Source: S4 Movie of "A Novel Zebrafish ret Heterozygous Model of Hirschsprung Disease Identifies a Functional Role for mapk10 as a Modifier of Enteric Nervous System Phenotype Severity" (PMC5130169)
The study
Ret is a receptor known to be needed for the development of enteric neurons, the nerve cells in the gut wall, and RET mutations are linked to Hirschsprung disease in people. The authors use zebrafish carrying ret hu2846, a point mutation giving a truncated, non-functional protein, to study gut neurons and gut movement.

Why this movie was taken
It is one of a set comparing spontaneous gut movements in wild-type, heterozygous and homozygous larvae. This one shows a living ret hu2846/+ (heterozygous) larva at 7 days post fertilization, lightly anaesthetised in tricaine, free-floating in an agarose trough and seen from the side. It was fed on days 5 and 6, then moved to a clean dish so the gut would be empty. Single greyscale view, no fluorescent marker; natural pigment is present. Recorded at 2.5 frames per second and played 20 times faster; the printed clock runs from 0 to 399 s. Scale bar 0.5 mm.

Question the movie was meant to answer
What movements does the gut wall make in a larva with one mutant copy of ret, where, how often and in which direction?

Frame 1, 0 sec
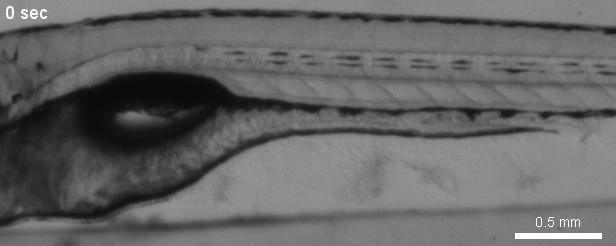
This larva's intestine is a single muscular tube running beneath the swim bladder and trunk muscle. With the head to the left, it runs from the wide intestinal bulb, below the dark-edged, gas-filled bladder, through the tapering mid-intestine to the narrow distal gut and the vent. Folded epithelium lines the tube, circular and longitudinal smooth muscle wrap it, and enteric neurons lie in its wall. In zebrafish of this age, work elsewhere shows that smooth muscle and interstitial cells of Cajal generate rhythmic contractions, while enteric neurons shape their frequency, reach and direction. Waves spread both ways from the mid-intestine, toward the head, probably mixing contents in the bulb, and toward the vent, moving them on [PMC7859111].

Neural crest-derived precursors need Ret to colonise the gut. The heterozygote keeps one working copy, so the test is whether half the gene dose leaves enough innervation for normal motility, remembering that tricaine may itself dampen neural activity.

At this moment the mid-intestine tapers smoothly, with no deep ring of constriction, but the floor of the bulb carries a shallow dent, which may be a contraction already under way. Mottled, oblique texture in the bulb and anterior mid-intestine probably reflects epithelial folds, and no large food bolus is evident, consistent with the fast. The inflated swim bladder suggests generally normal development. One frame cannot show whether the wall is resting or between waves.

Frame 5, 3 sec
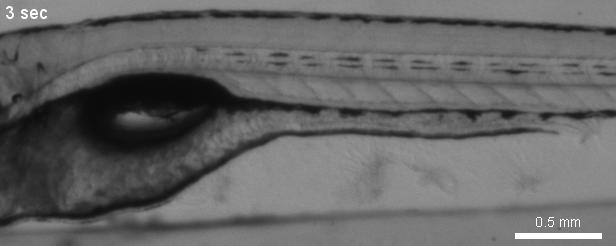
The smooth muscle around the bulb and its junction with the mid-intestine is active, so the gut was not simply at rest. Within three seconds the ventral wall at the junction changes from a smooth taper to a sharper angle, as wall there is drawn dorsally by about 10 µm. Farther forward, the dent in the bulb floor fills out by some 30–45 µm and the bulge behind it shifts headward, leaving a fuller ventral contour below the swim bladder. The epithelial folds rearrange with it, while the larva as a whole settles by only about 6 µm, so this is gut-wall movement rather than drift.

The headward order suggests shallow retrograde contraction. Circular muscle probably tightens near the junction, while the moving dent and bulge in the bulb floor may belong to an earlier contraction already leaving the bulb, or to fluid displaced ahead of the new one. No ring closes the lumen, and part of the shape change could be passive stretch or longitudinal-muscle shortening. The distal gut shows no clear wave yet. Rhythm and enteric neuron involvement cannot be judged from one short episode.

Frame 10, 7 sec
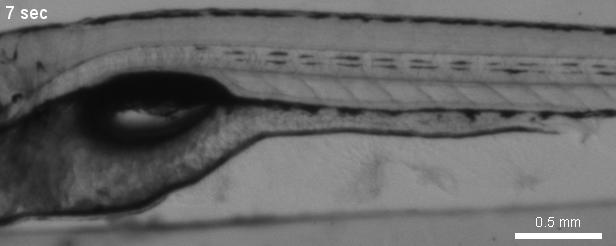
The headward wave in the anterior gut continues, so the shape change at the bulb junction was travelling rather than a local twitch. The angle where the mid-intestine opens into the bulb moves about 0.1 mm toward the head in roughly four seconds, near 30 µm/s, and the wall at its new position is drawn dorsally by about 20 µm relative to the trunk. Just behind the angle the wall drops slightly, a first hint of relaxation in its wake. Ahead of it, the dent in the bulb floor fills out, giving a fuller floor with a steeper rise behind. The larva itself begins to rise, by about 10 µm at the swim bladder, but this is too small and too even to make the local angle.

This sequence supports a shallow retrograde contraction, with circular muscle probably tightening in successive segments and pushing fluid into the yielding bulb. That would mix contents rather than clear them. Longitudinal-muscle shortening could add to the shift, since the lumen never closes. Small contour changes in the distal gut do not yet establish a wave toward the vent. This larva's heterozygous gut can therefore propagate a contraction, but whether enteric neurons guide it remains unresolved.

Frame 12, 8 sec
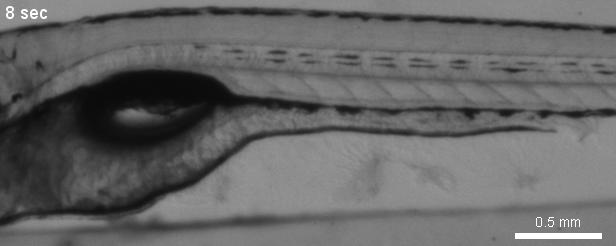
The retrograde contraction keeps advancing toward the posterior bulb at a broadly similar or slightly faster pace. In one to two seconds the angle at the bulb junction moves about 60 µm further toward the head, near 40 µm/s. The wall just ahead of it is drawn dorsally by several micrometres relative to the trunk, so circular muscle is probably being recruited segment by segment.

The epithelial folds above this wall also shift headward, but by much less than the angle. Most of the angle's progress is therefore a contraction front passing through the tissue, with a smaller part from tissue being pulled or pushed along, perhaps by longitudinal-muscle shortening. The anterior mid-intestine a few tenths of a millimetre behind narrows slightly, so muscle there is also active.

The larva rises by nearly another 10 µm at the swim bladder. Relative to the trunk the bulb floor sags by 10–15 µm, either because fluid fills it or because the body lifts away from a belly lying near the trough floor. The lumen stays open, which fits mixing better than forceful transport, and the distal gut still shows no clear wave toward the vent.

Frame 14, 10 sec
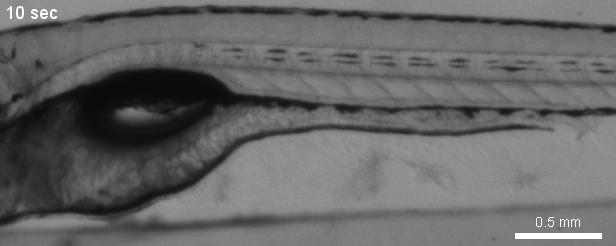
The retrograde contraction passes further into the posterior bulb. Its point of greatest narrowing travels at roughly 40 µm/s, close to the previous interval, so the wave is better read as fairly steady than as accelerating.

The ventral wall just ahead of the old angle is drawn dorsally by only 5–10 µm relative to the trunk; the rest of its apparent lift comes from the whole larva, which rises another 8 µm or so. Wall immediately behind the angle drops by a similar 5–10 µm, so circular muscle is probably relaxing there already, and the contraction moves as a short narrowed zone. Farther forward, the bulb floor sags by about 10 µm relative to the trunk. Displaced fluid may be filling the compliant bulb, although the floor hardly moves against the trough, so the rising body could produce the same change.

The anterior mid-intestine farther back narrows by another several micrometres. The lumen remains open, and the distal gut shows no definite wave toward the vent.

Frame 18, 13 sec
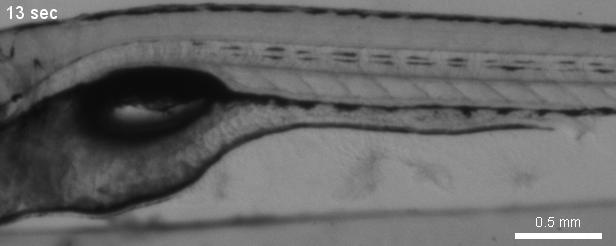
A second contraction appears to start in the anterior mid-intestine while the first runs on into the posterior bulb. The bend of the first wave moves roughly 110 µm toward the head in about three seconds, near 35–40 µm/s, and the wall behind it drops by about 10 µm as circular muscle relaxes in its wake. Some 0.3–0.4 mm farther back, the ventral wall of the anterior mid-intestine is drawn dorsally by 10–17 µm, so a new narrowed zone follows the first with a relaxed stretch between them.

The wall just ahead of the leading bend is drawn dorsally by only about 5 µm relative to the trunk. Much of its apparent lift is passive, because the larva rises another 10–15 µm at the swim bladder and shifts slightly headward. Relative to the trunk, the bulb floor ahead of the front sags and its bulge sharpens.

The folds lining the posterior bulb line up as more regular ridges and shift headward somewhat more than the body does. The epithelium is probably gathered by the tightening wall, perhaps with longitudinal-muscle shortening, but it moves much less than the front. No wave toward the vent is evident.

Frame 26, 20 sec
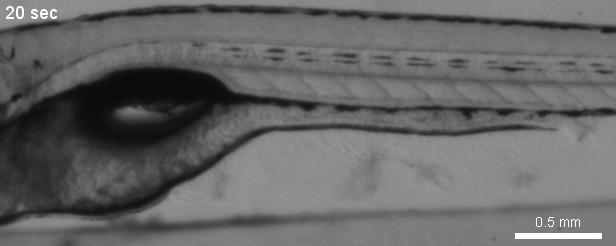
Two retrograde contractions now travel through the anterior gut one behind the other. The first carries on into the intestinal bulb and forms a clear notch in its ventral wall, advancing about 0.25–0.3 mm in seven seconds, near 40 µm/s. Wall it is crossing is drawn dorsally by about 40 µm relative to the trunk, so circular muscle is probably still being recruited ahead. The bulb floor in front of the notch sags by roughly 10–15 µm, which fits fluid being pushed headward into compliant wall, although the lumen stays wide open.

The sharper bend where the mid-intestine opens into the bulb is the second contraction. Its narrowed zone was in the anterior mid-intestine at 13 s and has now moved headward to the junction, where the wall is drawn dorsally by about 20 µm. Behind it the mid-intestine widens by some 5 µm, as expected if muscle relaxes once the wave has passed. The two zones lie about 0.5 mm apart.

The larva stops rising about midway and starts to settle again, which moves the whole gut passively. The distal gut still shows no clear wave toward the vent.

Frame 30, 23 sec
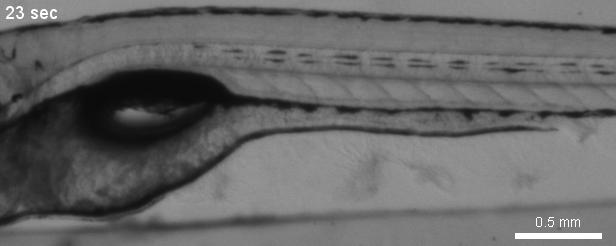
The second contraction moves off the mid-intestine–bulb junction, following the first through the bulb. Over three seconds its bend travels roughly 100 µm headward, about 30–35 µm/s. Wall just ahead is drawn dorsally by about 15 µm, and wall it has just passed drops by 5–10 µm once the settling of the whole larva, also about 10 µm, is allowed for. Circular muscle is therefore probably shortening on the head side and relaxing on the tail side of the same narrow zone.

The front notch, about 0.5 mm ahead, also moves headward, with the floor rising 15–20 µm in front of it and dropping behind. Two narrowed zones separated by relaxed wall, which entered from the mid-intestine one after the other, mean successive waves rather than the two edges of one broad contraction. The notch flattens as it goes, so the leading contraction may be weakening or spreading in the wider bulb.

Nearby epithelial folds shift much less than the bend, so this is mainly a propagating change in muscle state. The distal gut shows no clear wave toward the vent.

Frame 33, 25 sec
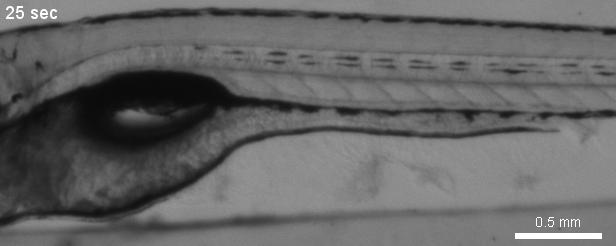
The second contraction keeps moving headward through the posterior bulb. Its bend in the ventral wall shifts about 50–60 µm further toward the head, in the tens of µm per second, at much the same pace as the wave ahead of it.

Wall just ahead of the bend is drawn dorsally by less than 10 µm relative to the trunk, so circular muscle there is probably still tightening. The larva itself settles by about 5–8 µm. After allowing for this, the wall behind the bend drops by some 5 µm, which fits continued relaxation in the wake but is close to the limit of what can be judged.

The overlying folds shift headward by less than the bend and lie more closely as oblique ridges, suggesting that the tightening wall gathers the epithelium. The first contraction's notch has nearly faded at the front of the bulb floor and the lumen stays open, which favours gentle mixing. The distal gut shows no clear wave toward the vent.

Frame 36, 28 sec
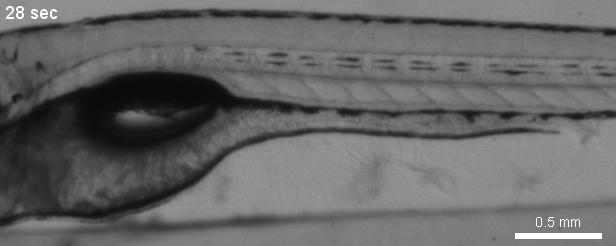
The second retrograde contraction continues through the posterior bulb without stalling. Its narrowed zone advances by roughly 60–70 µm in two to three seconds, close to the earlier 30 µm/s. The visible angle seems to linger because it reaches a gentle bend that the bulb wall carries even between waves; the dorsal pull itself moves on.

The wall at and just ahead of the angle is drawn dorsally by about 10–13 µm relative to the trunk, while wall behind drops by only a few micrometres once the larva's continued settling is removed. Circular muscle is therefore probably still being recruited headward, with slow relaxation behind. Farther forward, the bulb floor rises by 5–12 µm relative to the trunk, as the larva returns toward its earlier level and the bulb becomes shallower again.

The overlying folds rearrange locally without a consistent headward shift, so the wall is not pulling the epithelium steadily along. The lumen stays open, and the distal gut shows no clear wave toward the vent.

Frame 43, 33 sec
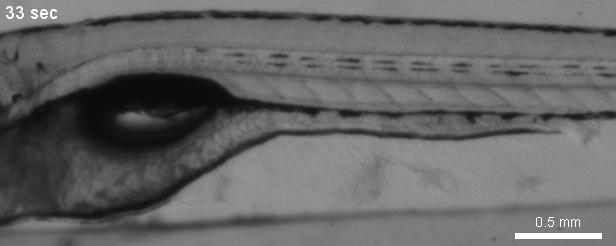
A third contraction arrives at the mid-intestine–bulb junction as the second runs into the posterior bulb. The second wave covers about 0.2 mm in five seconds, roughly 40 µm/s. It draws the posterior bulb wall dorsally by 20–27 µm, and the wall at the bend's old position drops by about 15 µm, as expected if circular muscle relaxes after the wave passes.

From about 31–32 s a new sharp angle appears on the tail side of the junction and moves headward, with wall there drawn dorsally by some 12–15 µm. The anterior mid-intestine behind it widens by about 7 µm, so the narrowing began farther back, 0.2–0.3 mm into the mid-intestine, and is now moving forward.

The same stretch narrowed near 15 s and again at 31 s, and angles formed at the junction near 3, 17 and 33 s. That gives a rhythm of about 16 s with new waves starting before the previous one has left the bulb. A pacemaker, perhaps interstitial cells of Cajal, could set such an interval. At the very end of the interval, tissue inside the mid-intestine, about half a millimetre behind the junction, starts to shift tailward, which may be the first sign of separate activity there.

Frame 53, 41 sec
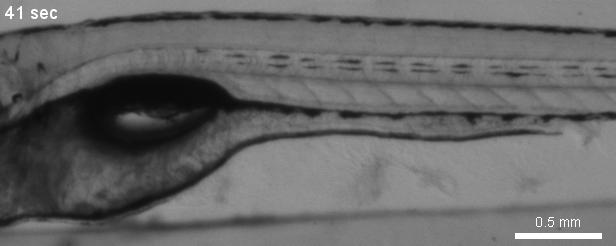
A third retrograde contraction follows the second through the bulb, and the mid-intestine makes a separate movement toward the vent. From the mid-intestine–bulb junction, the third wave's angle travels about 0.2 mm headward in eight seconds, 25–30 µm/s. Wall it reaches is drawn dorsally by roughly 15–20 µm, and behind it the wall drops 10–15 µm and curves smoothly, consistent with circular muscle relaxing in the wake.

The second wave has not died out: farther forward it draws up the bulb floor by a further 15–20 µm, leaving a rounded bulge between the two contracting regions. Fluid is probably shuffled between these shallow constrictions, which favours mixing. The ridged epithelial texture also retreats headward with the angle, perhaps as folds open in the relaxing segment behind.

About 0.5–0.7 mm tailward of the junction, mucosa or contents inside the mid-intestine lurch a few tens of micrometres toward the vent from about 33 s, with the shift reaching more tailward tissue over several seconds, then begin to drift back. The outer wall there moves by only a few micrometres. This may be a weak anterograde contraction, perhaps of longitudinal muscle. It fades within the mid-intestine, and the gut near the vent does not move.

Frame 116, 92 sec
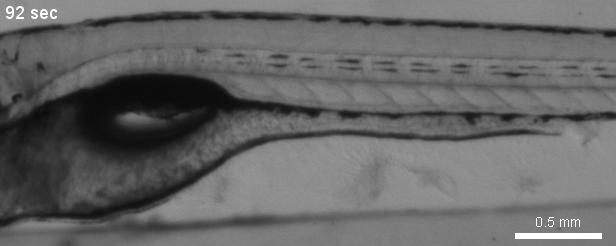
The anterior gut keeps a steady rhythm of retrograde contractions, which pass the mid-intestine–bulb junction near 51 and 67 s and, weakly, near 84–87 s, about every 16–17 s. Each narrowing starts 0.2–0.3 mm back in the mid-intestine, crosses the junction and runs through the posterior bulb at 30–40 µm/s, so one wave is still in the bulb when the next forms.

The epithelium follows the cycle, with regular oblique ridges at the junction when the angle forms and coarser folds as the bend moves into the bulb. A regular pacemaker, perhaps interstitial cells of Cajal driving smooth muscle, could explain this fixed origin and rhythm. By the last cycle the junction wall moves only a few micrometres instead of some 15 µm, so circular muscle is shortening less although the timing holds.

Near 77 s the mid-intestine again makes a brief tailward movement: tissue inside it, about 0.5–0.7 mm behind the junction, shifts some 30 µm toward the vent and then eases back. This follows the similar movement at 33 s by about 44 s and hints at a slower, separate rhythm directed toward the vent. It fades within the mid-intestine, and the distal gut keeps its contour.

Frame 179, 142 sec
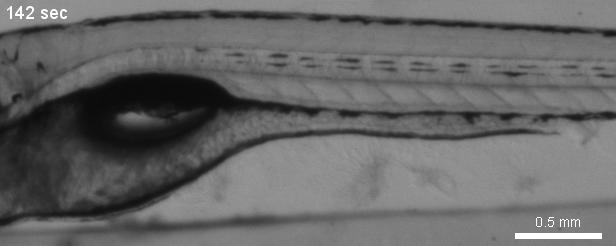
The retrograde rhythm persists but its contractions have become very shallow, so the anterior gut looks almost quiet. Waves still cross the mid-intestine–bulb junction near 102, 118 and 135 s, about 16–17 s apart and still headward, but they move the ventral wall there by only about 1–5 µm, against 13–20 µm in the first minute. The sharp junctional angle and deep bulb-floor notch no longer form.

The unchanged interval suggests that the pacemaker keeps its timing while muscle shortens less. Muscle may be responding less, or excitatory drive may be lower; an empty lumen offering little stretch, or tricaine, could contribute. The epithelial folds in the posterior bulb still rearrange subtly with the weak activity.

Near 118 s tissue inside the mid-intestine, half a millimetre or more behind the junction, again shifts some 30–40 µm toward the vent, about 41 s after the last such movement. Weak tailward activity therefore continues even as the headward waves fade. Nothing reaches the vent, and this weakening alone does not indicate a *ret* effect.

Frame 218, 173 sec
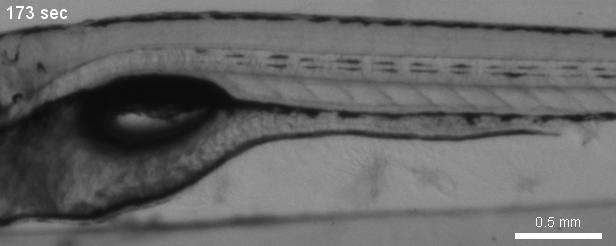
The retrograde contractions strengthen again without having stopped. Waves cross the mid-intestine–bulb junction near 151 and 168 s, on the same 16–17 s rhythm, and now draw the wall there dorsally by about 7–11 µm, roughly twice as far as the preceding ones. By 172–173 s the bulb floor carries a shallow notch, with a gentle bulge behind it and sagging floor ahead.

The notch and the kink near 168 s belong to different waves. At 35 µm/s a contraction needs about 20 s to run from the junction to the front of the bulb, so the notch is the wave that crossed the junction at about 151 s, and the kink is its successor. Circular-muscle shortening probably displaces fluid between these shallow constrictions. The folds toward the junction also line up as clearer oblique ridges.

A steady interval with changing depth favours a continuous pacemaker whose muscle response waxes and wanes. Near 157 s tissue inside the mid-intestine shifts tailward by about 20 µm, some 40 s after the movement at 118 s, and spreads about 0.2 mm toward the vent before fading. The distal gut shows no wave.

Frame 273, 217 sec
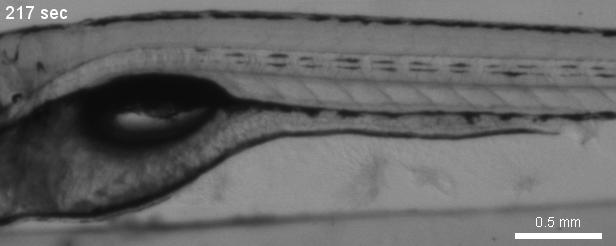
Shallow retrograde contractions continue on the same rhythm, crossing the mid-intestine–bulb junction near 185 and 202 s, with another arriving at 217 s. Each draws the junction wall dorsally by about 11 and then 6 µm and runs headward into the posterior bulb, so the bulb floor alternates between a shallow dent and a rounded contour. The bend at 217 s lies somewhat farther toward the tail than earlier ones because that wave has only just begun in the anterior mid-intestine; no contraction runs tailward across the junction.

The interval of about 17 s matches the first minute, although the depth is smaller and falling. Pacemaker drive therefore seems to persist with weaker muscle shortening. The epithelial folds rearrange only locally, without the strong headward gathering seen at the start.

Near 197 s tissue inside the mid-intestine makes another tailward shift, of roughly 25 µm, about 40 s after the last. It moves the outer wall very little and dies away within the mid-intestine. The distal gut shows no wave toward the vent.

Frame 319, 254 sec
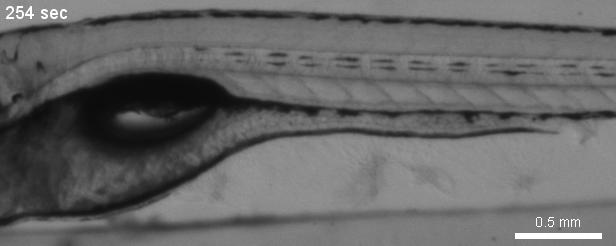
The retrograde contractions fade until they barely move the wall. The one arriving at 217–219 s draws the mid-intestine–bulb junction dorsally by only about 4 µm, and those due near 237 and 253 s by about 1 µm, at the limit of what can be seen. Faint dents in the posterior bulb still move headward at the expected times, so the 16–17 s rhythm probably continues beneath an almost constant, smooth taper. Epithelial folds in the posterior bulb shift only slightly.

Muscle shortening has therefore fallen again, as it did after about 90 s, while the timing seems to be kept. Weaker muscle response or weaker drive could both do this, and the movie does not report either.

The mid-intestine, by contrast, is active. From about 238 to 250 s, tissue inside it brightens and shifts tailward in sequence over roughly 0.3 mm, near 30 µm/s, with tiny indentations of the wall. This is a weak anterograde wave, about 44 s after the one at 197 s. It stops within the mid-intestine, and the distal gut near the vent stays still.

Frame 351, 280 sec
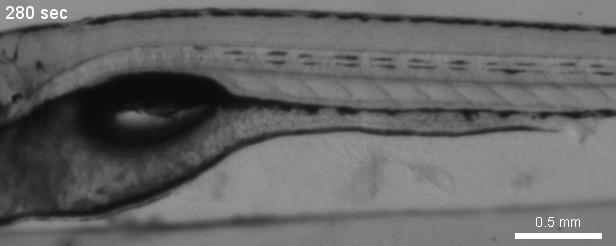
The anterior gut remains near its weakest, but its retrograde rhythm can still be traced. One contraction crosses the mid-intestine–bulb junction near 270 s, drawing the wall dorsally by about 3 µm before a faint dent passes headward along the bulb. That is one cycle after the barely visible wave near 253 s. The ventral wall otherwise keeps a smooth taper, and the folds are not gathered toward the head. The whole larva rises by nearly 10 µm, trunk and swim bladder included, which moves the wall passively but cannot make a travelling dent.

This supports steady timing with waxing and waning shortening, with the empty lumen and tricaine possibly keeping it shallow.

From about 273 s tissue inside the mid-intestine, roughly 0.5–0.7 mm behind the junction, brightens and moves 35–50 µm toward the vent, peaking near 278 s. This is another weak anterograde wave, about 37 s after the last, and it is still under way at 280 s. The gut near the vent holds its width and shows no movement yet.

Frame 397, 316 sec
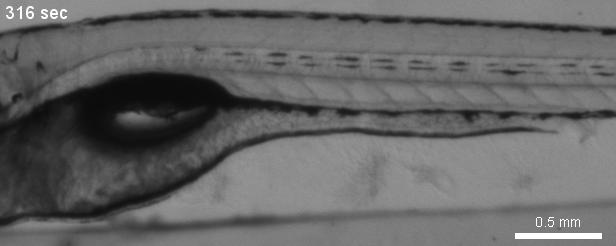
The bulb muscle contracts more deeply again on its unbroken retrograde rhythm. Waves cross the mid-intestine–bulb junction near 288 and 305 s, drawing the wall dorsally by about 9 and 7 µm, and the folds beside it gather into clearer oblique ridges. The shallow notch that marks the bulb floor from about 310 s is the wave that crossed the junction at 288 s, some 22 s earlier, while the one from 305 s is still behind it. The whole larva settles only about 5 µm, which cannot create these local dents.

The return of depth after about a minute of faint waves resembles the recovery near 150–170 s. Circular muscle probably responds more strongly for a few cycles while the pacemaker timing stays near 17 s.

The anterograde wave under way at 280 s travels farther than earlier ones. By 286–288 s the tailward shift reaches tissue about 0.9–1.0 mm behind the junction, so it covers roughly 0.4–0.5 mm in all, near 30 µm/s. A second region begins to move as the first drifts back. It still fades before the last part of the gut, and the wall near the vent does not move.

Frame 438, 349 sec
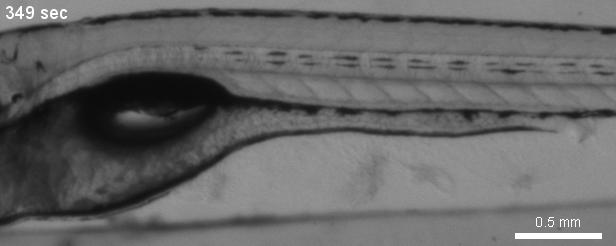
Weak retrograde contractions persist, crossing the mid-intestine–bulb junction near 322 and 340 s, about 17 s apart. They draw the wall there dorsally by about 5 and then 2 µm, so the depth is falling again. The bulb-floor notch moves off headward early in the interval, and only slight changes in the junction's bend follow. The larva rises by about 4 µm, which cannot produce these local changes. The interval remains that of the first minute, so the pacemaker probably keeps its period while circular muscle shortens less. The epithelial folds keep their oblique ridges and shift only locally.

The clearest event now lies in the mid-intestine, where an anterograde wave passes. Near 318 s tissue half a millimetre behind the junction brightens and shifts tailward, by about 323–328 s the region behind it follows, and the disturbance reaches roughly 1 mm from the junction by about 338 s. It travels at 20–30 µm/s, with small wall indentations, some 40 s after its predecessor.

Contents or mucosa are displaced a few tens of micrometres toward the vent, probably by circular or longitudinal muscle. The wave does not reach the vent.

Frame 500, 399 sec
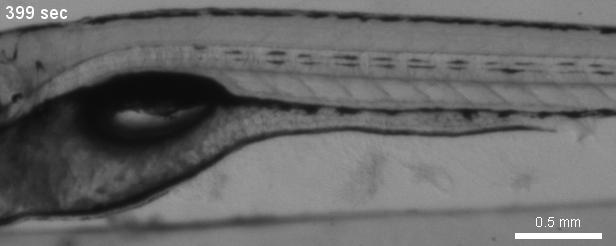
The retrograde rhythm is at its faintest as the recording ends, but it has not stopped. Contractions near 358, 374 and 391 s draw the mid-intestine–bulb junction dorsally by only 1–2 µm, still about 17 s apart and still headward, while the outer contour looks almost constant. This supports a pacemaker that keeps its period while contraction weakens.

The mid-intestine makes another anterograde movement from about 355 to 370 s, again displacing tissue a few tens of micrometres tailward as far as roughly 1 mm behind the junction, and a smaller one near 397 s.

Across the movie, headward waves recur every 16–17 s throughout, vigorous for about the first 90 s and shallow afterwards, and weak tailward waves recur in the mid-intestine about every 40 s. This larva can therefore propagate contractions in both directions with one working *ret* copy. No wave reaches the vent; the empty lumen, tricaine or sparser distal innervation could each explain that, and the movie does not report neurons. Any gene-dose effect requires comparison with wild-type and homozygous siblings.

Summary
The larval gut is a muscular tube whose circular muscle, probably paced by interstitial cells of Cajal and modulated by enteric neurons, can pass shallow contractions along its wall. Throughout the recording, retrograde contractions started in the anterior mid-intestine, about 0.2–0.3 mm tailward of its junction with the bulb, and ran headward across the junction and through the posterior bulb at about 30–40 µm/s. They crossed the junction near 4, 18, 34, 51 and 67 s and then on to about 391 s, every 16–17 s. Because each took some 20 s or more to leave the bulb, two were usually present together, about 0.5 mm apart. Wall ahead of each was drawn dorsally and wall behind dropped, as expected for contraction followed by relaxation. The lumen stayed open, favouring mixing over emptying.

Depth changed while timing held. The junction wall moved about 13–20 µm in the first 70 s, only 1–5 µm at about 85–135 s, 7–11 µm at 150–185 s, about 1–4 µm at 219–270 s, 5–9 µm at 288–322 s, and 1–2 µm at the end. Between about 3 and 33 s the whole larva also rose by some 45 µm at the swim bladder and sank back, adding passive movement.

A second, slower activity lay in the mid-intestine. About every 40 s (near 33, 77, 118, 157, 197, 241, 278, 318, 360 and 397 s) tissue inside it shifted a few tens of micrometres toward the vent, at first over 0.2–0.3 mm and, in the waves of about 278–370 s, over up to 0.5 mm.

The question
The movie answers this fairly well for one larva. Headward waves run from the anterior mid-intestine through the bulb at about 3.5 per minute. Tailward waves run within the mid-intestine at about 1.5 per minute and 20–30 µm/s, moving the outer wall only a few micrometres. None reaches the last part of the gut or the vent. Both directions spreading from the mid-intestine agree with work elsewhere [PMC7859111], and weak tailward movements at 1.7 per minute have been reported at 7 days [PMC8821699]. In the study's wild-type recording, tailward waves move the mid-intestinal wall more clearly, often 30–40 s apart. One larva of each genotype cannot show whether losing one *ret* copy weakens them.

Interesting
First, the headward waves kept their period while their depth waxed and waned. This separates timing from strength: the pacemaker probably ran on while muscle response or excitatory drive changed, or tricaine and handling altered it. I am fairly sure of the steady timing, less so where waves move the wall by only 1–2 µm, and unsure of the cause. Longer recordings at several tricaine doses, with calcium imaging of smooth muscle and interstitial cells, would test it.

Second, two rhythms of about 17 and 40 s began in neighbouring stretches of mid-intestine and ran in opposite directions. They may have separate pacemakers or different neural control. I am confident of both intervals and directions, but not of which muscle layer makes the tailward shift. Calcium imaging of both layers, with blockade of Ano1 channels or of neurons, could test it.

Third, the tailward waves stopped in the mid-intestine. In some *ret* hu2846 heterozygotes enteric neurons are restricted to the rostral mid-intestine, while others are little affected [PMC7859111], so sparse distal innervation is one possible reason; an empty lumen and tricaine are others. I am sure that none was visible near the vent, and unsure why. Counting enteric neurons in the same larva after filming would test it.

